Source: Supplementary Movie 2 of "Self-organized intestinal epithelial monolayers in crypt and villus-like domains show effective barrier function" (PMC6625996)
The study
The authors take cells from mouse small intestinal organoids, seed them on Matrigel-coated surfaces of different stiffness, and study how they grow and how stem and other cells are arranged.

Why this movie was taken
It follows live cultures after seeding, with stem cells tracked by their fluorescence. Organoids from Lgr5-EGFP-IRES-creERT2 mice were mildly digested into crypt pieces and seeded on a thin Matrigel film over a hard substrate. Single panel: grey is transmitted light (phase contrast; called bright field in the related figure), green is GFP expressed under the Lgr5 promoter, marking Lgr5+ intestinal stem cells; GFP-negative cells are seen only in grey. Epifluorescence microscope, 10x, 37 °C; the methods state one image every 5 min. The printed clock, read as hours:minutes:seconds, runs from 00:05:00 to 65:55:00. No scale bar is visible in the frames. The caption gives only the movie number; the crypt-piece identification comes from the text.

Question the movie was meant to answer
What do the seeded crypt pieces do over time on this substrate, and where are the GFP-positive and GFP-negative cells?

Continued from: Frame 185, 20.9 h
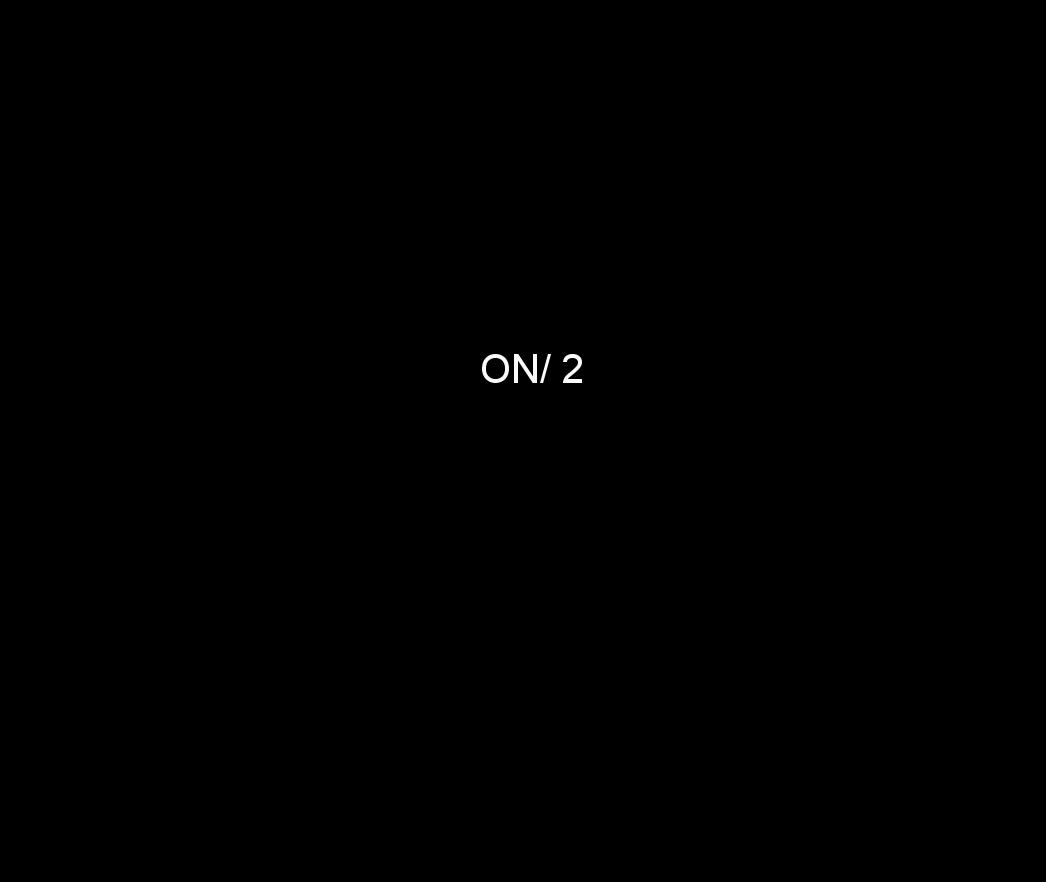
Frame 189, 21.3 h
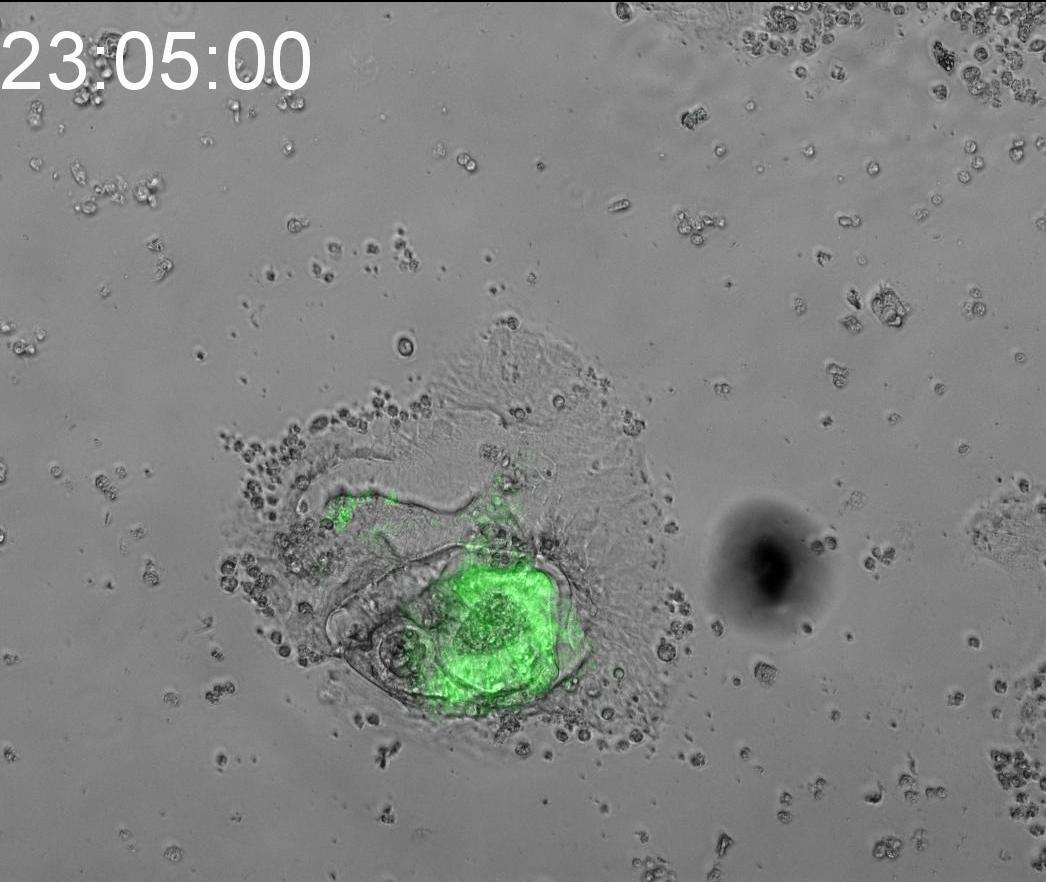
Across the eight unrecorded hours (15:00 to 23:00 on the clock), the epithelium has become a compact, crypt-like core within a broad, thin skirt. The same stuck debris lies beside it in the same pattern, so this is the same piece in a slightly shifted field. Lgr5-GFP-rich cells form a thick wall, radially striped in places as columnar cells would be, around a dim, granular centre. That arrangement outlasting the gap strengthens the case for a lumen holding shed cells. GFP-negative tissue beside it contains a smaller rounded space, probably a second cavity.

The surrounding skirt lacks clear GFP and carries fine streaks radiating from the core. It is probably differentiating cells spreading flat on the stiff base, with rounded cells collected at its rim, though some streaks may be Matrigel strained by the core's pull. Only a few GFP-positive cells remain in the far band and at its junction with the core; migration, reporter loss or new imaging settings could each explain this. Nothing visibly changes over the next five minutes.

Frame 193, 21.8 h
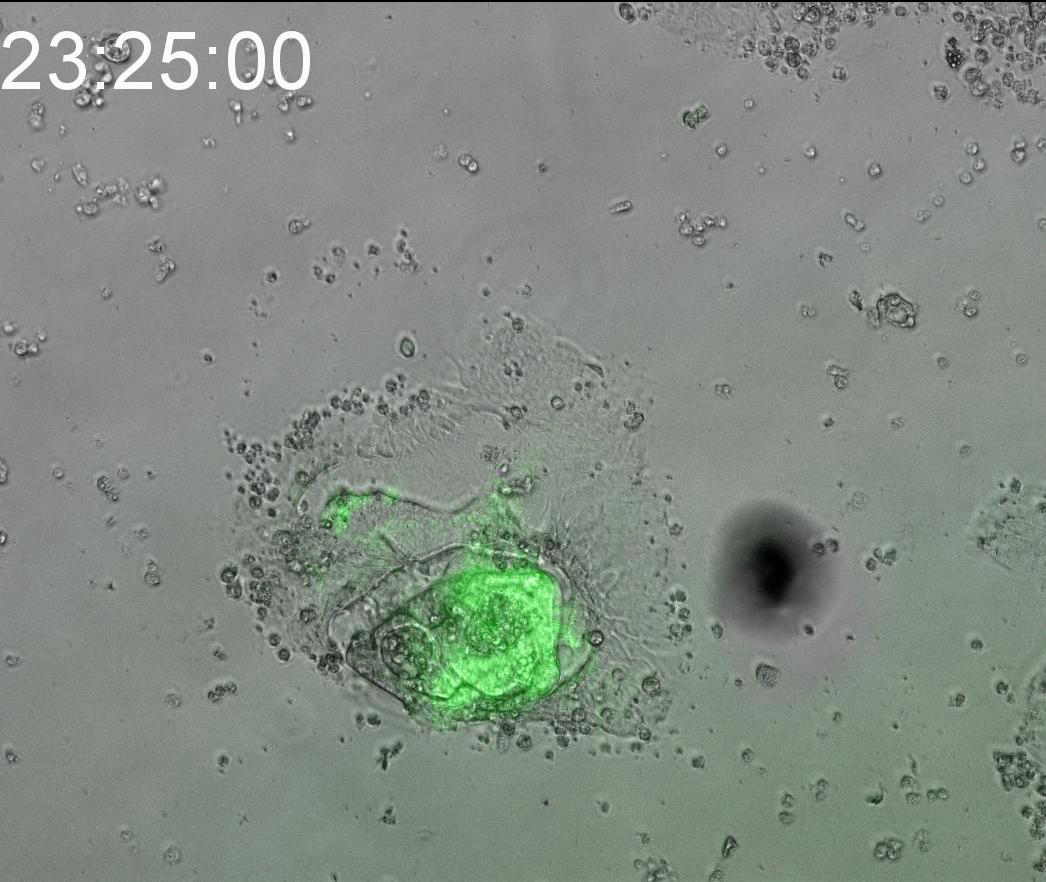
The crypt-like core and its spreading skirt are holding their arrangement over these 20 minutes. The thick Lgr5-GFP-rich wall still surrounds a granular centre, GFP-negative tissue with its smaller rounded space stays beside it, and the streaked skirt remains spread around both. This stability fits junctions and adhesion balancing the core's tension, with no sign of the core collapsing or pulling the skirt in.

The one distinct event is a single rounded, refractile cell that appears at the tip of the core, on the stem-rich side, between 23:10 and 23:15 and stays there. It could be a cell being extruded, one rounding up for division, or a loose cell that drifted in; no division follows so far.

The granular centre and the far band look somewhat more GFP-positive, but a diffuse haze also rises over cell-free areas, so this is not evidence of new Lgr5 expression. The skirt's sharper corner below the core may be slight spreading or a focus change.

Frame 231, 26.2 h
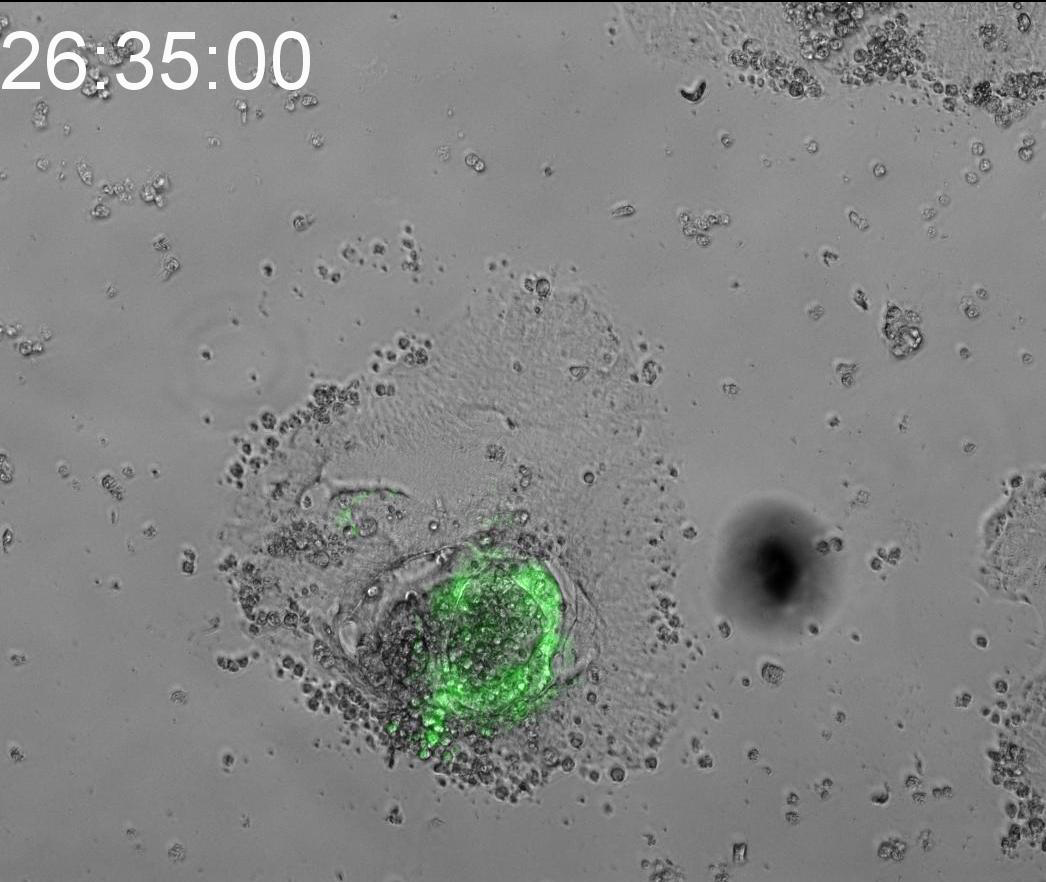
The core is probably opening up and shedding cells, while stem-rich epithelium persists around its centre. From 24:30 on the clock, the smaller rounded space in the GFP-negative tissue loses its outline and is replaced by a dark heap of granular, rounded cells. By 25:00 the smooth lower boundary breaks up beside it, and rounded cells, some still GFP-positive, collect there. A ruptured cavity spilling trapped cells would explain this, as would local extrusion or death, but cells heaped over an intact cavity would look alike. Retained EGFP need not mean that expelled cells are still stem cells.

Mainly after 25:30, the dim, granular centre widens and the Lgr5-GFP-rich wall narrows to a curved rim. Lumen widening or loss of wall cells fits, though overlying cells may also mask GFP.

GFP fades in the wall too, by about 40% from 24:00, so part of the dimming is probably bleaching or another imaging effect shared by the whole field. The far band loses a larger share, most of its signal, consistent with differentiation or cells moving away there. The GFP-negative skirt persists and extends slightly at its far side, with shed cells along its rim.

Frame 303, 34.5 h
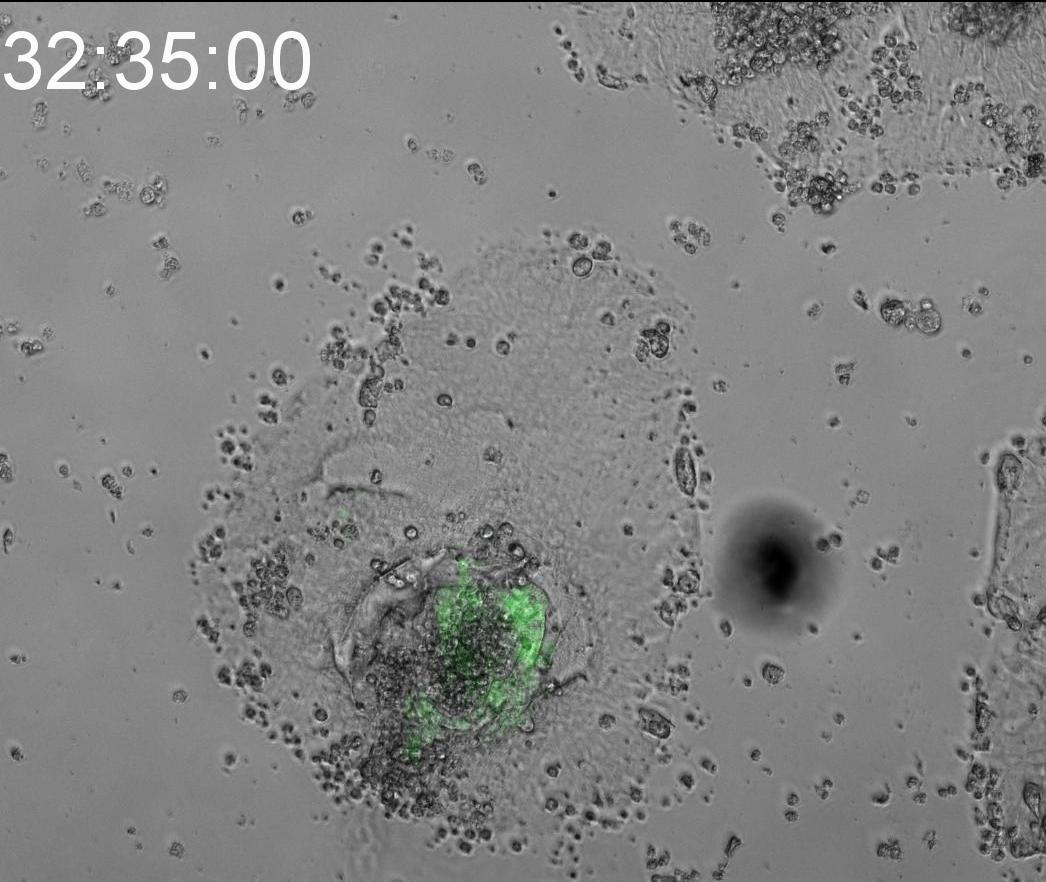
The stem-rich core is thinning and shedding while GFP-negative epithelium keeps spreading around it. Over these six hours the Lgr5-GFP-rich wall breaks into brighter patches, and rounded cells fill the centre and merge with the dark heap beside it. From about 27:05 to 28:20 a smooth, curved border encloses that heap, so the second cavity survived, and the complete rupture I inferred by 25:00 was premature.

GFP dims steadily almost everywhere. The wall's end nearest the shed cells and the opposite side each lose about three-fifths of their signal; the latter looks brighter because it started brighter. The far band almost vanishes. So even a fade is what bleaching under repeated imaging would give, while gradual wall thinning, cell loss or declining Lgr5 expression could add to it. The movie has no unbleached reference to separate these, so the dimming by itself does not show loss of stem cells.

The skirt advances outward with rounded cells at its rim, and neighbouring GFP-negative sheets expand too, so flat spreading on this stiff base is not unique to this piece. Late on, oval or elongated bodies appear along several margins; they may be compacted shed cells or folded edges.

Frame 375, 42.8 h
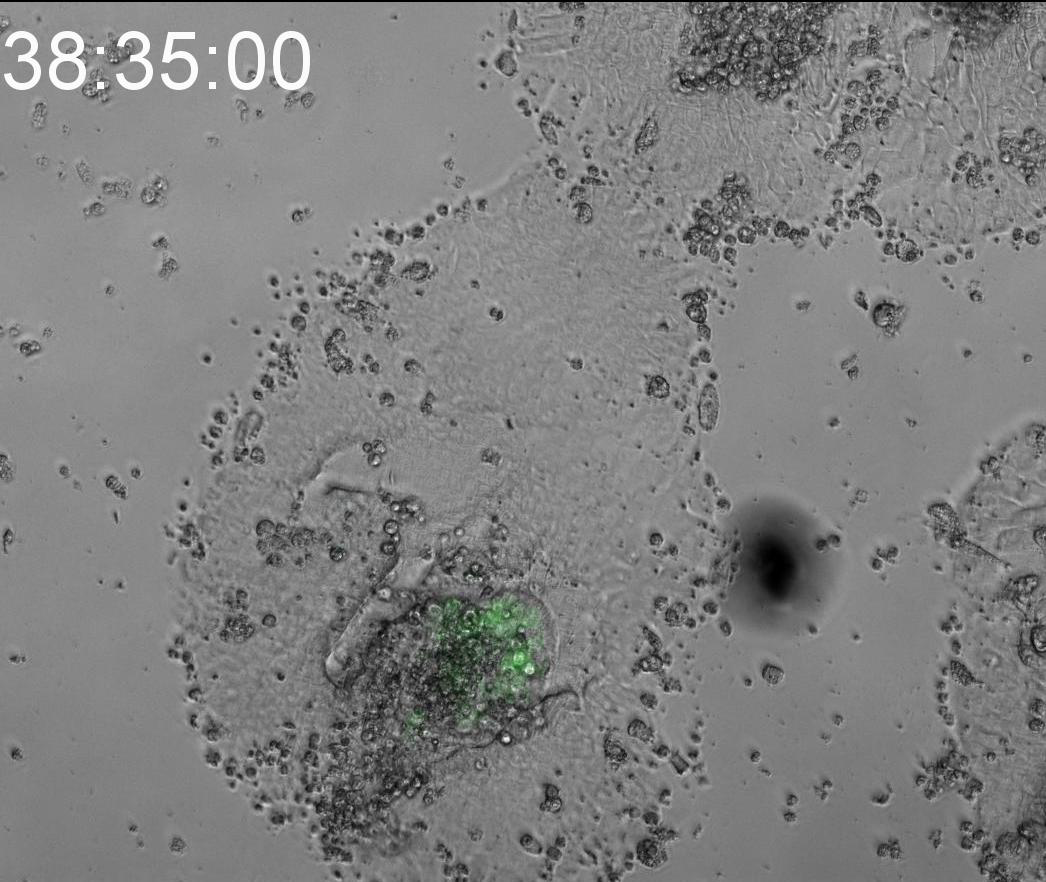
The stem-rich core abruptly shows an enclosed, cell-packed cavity and slowly loses it again, while the GFP-negative skirt spreads until it meets a neighbouring sheet. Within about 15 minutes, by 34:05 on the clock, Lgr5-GFP that had veiled the centre gives way to a crescent along one side, and a sharp, smooth border encloses the packed rounded cells. The core's outer edge does not move, so this is not measurable swelling; wall cells may have drawn off the top of the cavity, or the cavity may have filled upward. Debris on the substrate stays equally sharp, so a simple stage or focus jump is less likely, though not excluded.

The crescent holds until about 35:45, then the border and pattern fade over roughly an hour. The GFP-positive layer withdraws inward by about a cell's width and GFP becomes patchier across the centre. Slow leakage, wall contraction or rounded cells covering the wall would fit. The wall was therefore still able to enclose a space after the break-up I described at 34.5 h.

The skirt's leading edge reaches the neighbour around 37:35, and by 38:35 the two look continuous, with rounded cells still lining the remaining free margins. New cell–cell junctions probably form there. GFP-positive cells stay confined to the core, with no clear signal in the expanding sheets, consistent with differentiated progeny.

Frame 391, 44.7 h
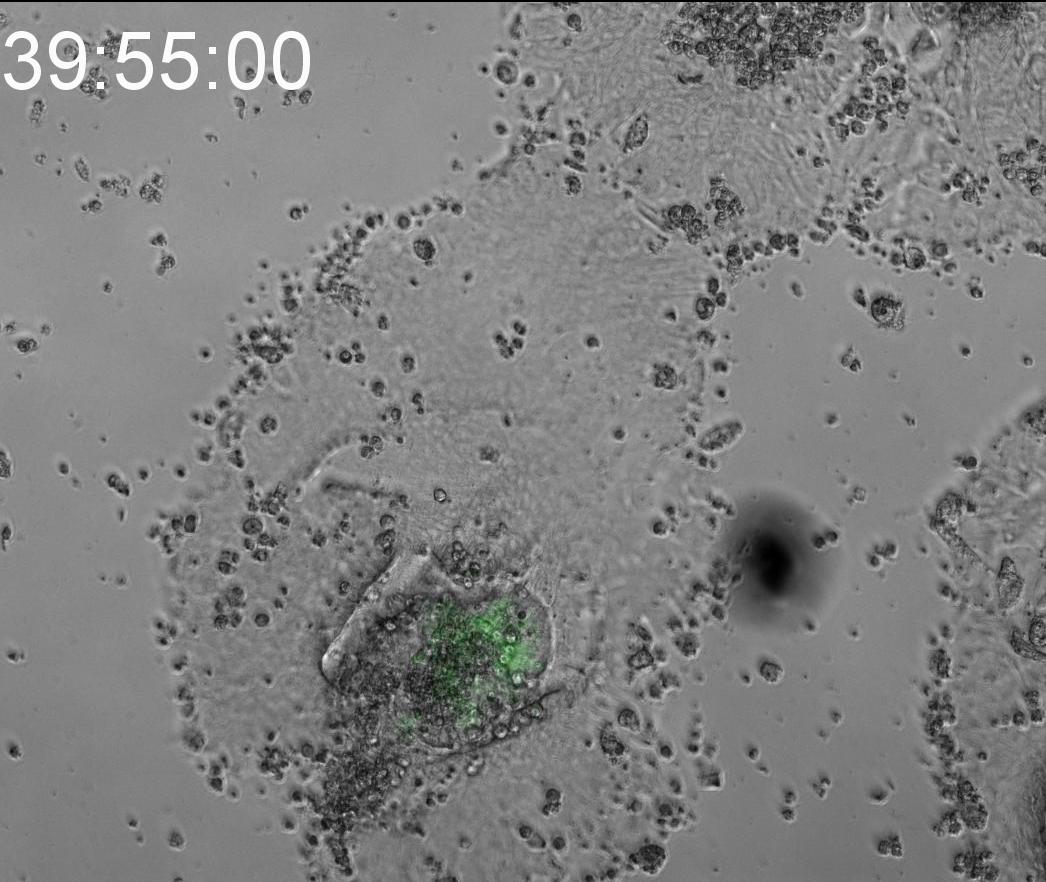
The two GFP-negative sheets are consolidating their contact into one epithelium. The join holds for the full 80 minutes, and fine streaks sharpen beside the rounded-cell clump at the seam and along the nearby free edge. These are probably folds or aligned cell edges where crawling margins and new junctions pull on the merged sheet. The skirt's outer margin away from the neighbour still creeps outward with rounded cells along it, so contact inhibits spreading only locally, if at all.

Between 39:10 and 39:25 a small clump of rounded cells drifts from the ridge above the core onto the flat sheet and settles beside a cell already lying there. These are loose, probably shed cells moving over an intact epithelium, so their arrival is not evidence of extrusion at that spot.

The smooth outer border of the core becomes clearer, most sharply at 39:55, but the GFP inside does not gather into a crescent again, and focus shifts at that time. The border therefore gives no evidence that the cavity has refilled. Lgr5-GFP remains confined to this core, and its slight dimming and graininess are not secure evidence of lost expression.

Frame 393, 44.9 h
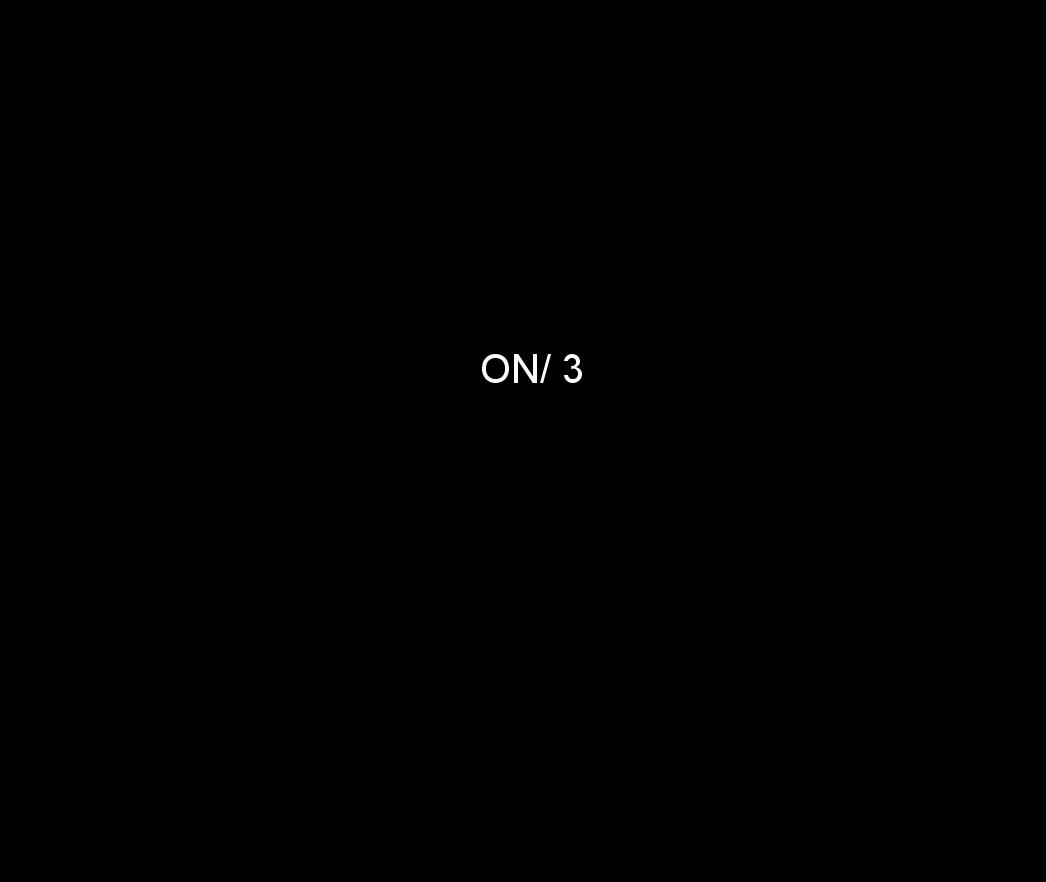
The epithelium did not visibly change in the last five minutes of this recording, up to 40:00 on the clock. The Lgr5-GFP-positive cells remain inside the granular core, brightest beside the wall facing the open skirt, and the GFP-negative skirt stays continuous with its neighbouring sheet. The core's smooth outer border also persists, so its clarity at 39:55 was not a one-frame flicker. It marks where the core meets the flat skirt; with GFP still spread patchily through the packed cells, it does not tell whether a cavity inside is open, sealed or collapsed.

A title card reading "ON/ 3" then hides the tissue and probably introduces a third recording, as "ON/ 2" did before the earlier eight-hour gap. If recording paused again, shedding, spreading or core collapse could go on unseen, and a different GFP brightness afterwards could come from new settings, or from EGFP replaced after bleaching, rather than altered Lgr5 expression.

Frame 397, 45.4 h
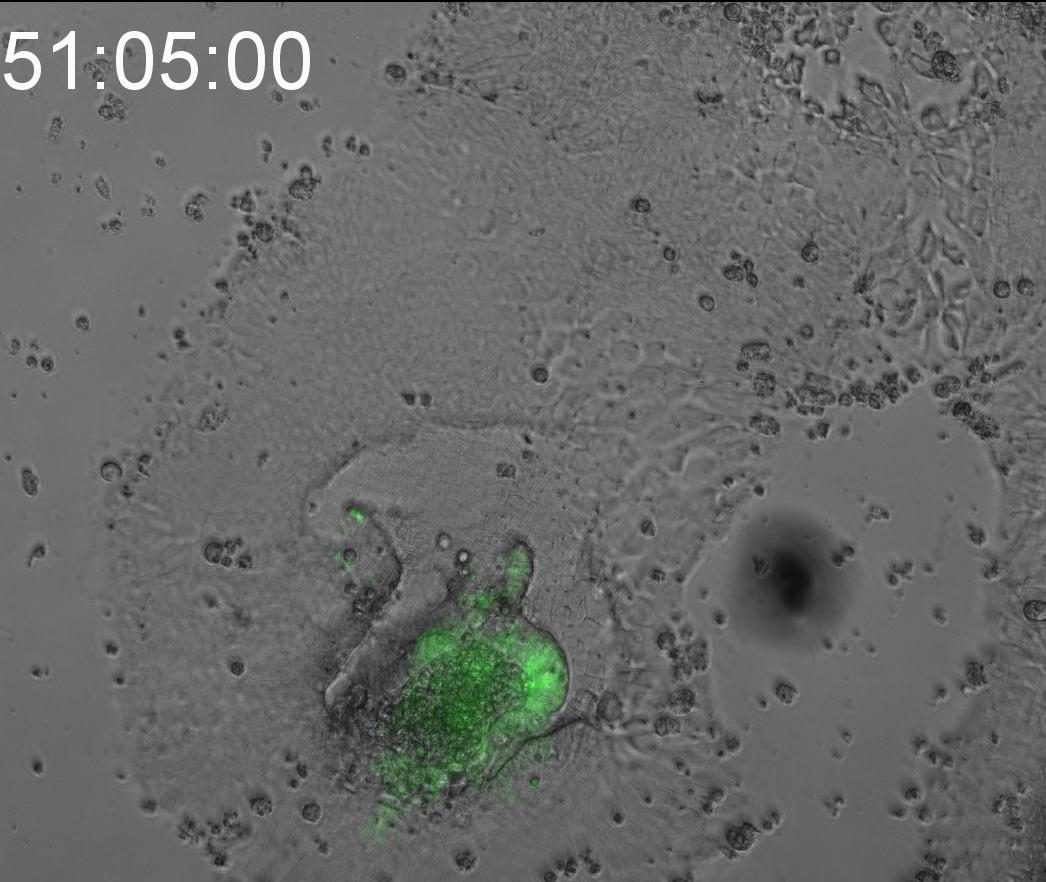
Across the eleven unrecorded hours (40:00 to 51:00 on the clock), the stem-rich core has reorganised into what look like crypt-like buds; the debris around it matches, so it is the same piece. Lgr5-GFP-rich cells now form a thick, smooth lobe bulging from one side, with a smaller, weaker finger beside it. In organoids, actomyosin-driven apical constriction and falling lumen volume help to form such buds (PMC11999871); neither was recorded here. The stem compartment therefore outlasted the wall thinning I described at 34.5 h. Its GFP is much brighter than at 40:00, which new settings, EGFP replaced during hours without illumination, or renewed Lgr5 expression could each explain.

The granular centre holds packed rounded cells, probably shed into a lumen, whose weaker signal may be retained EGFP or autofluorescence.

Around the core, GFP-negative cells form a broad, flat sheet with polygonal outlines close to the lobe, as expected of differentiated epithelium. Curved ridges in it may be folds or lifted edges under tension. One small GFP-positive group sits apart from the core. Bare substrate still separates parts of the sheet, and its part farthest from the core already has smooth openings crossed by stretched cells. Nothing clearly changes over the next five minutes beyond slight focus drift.

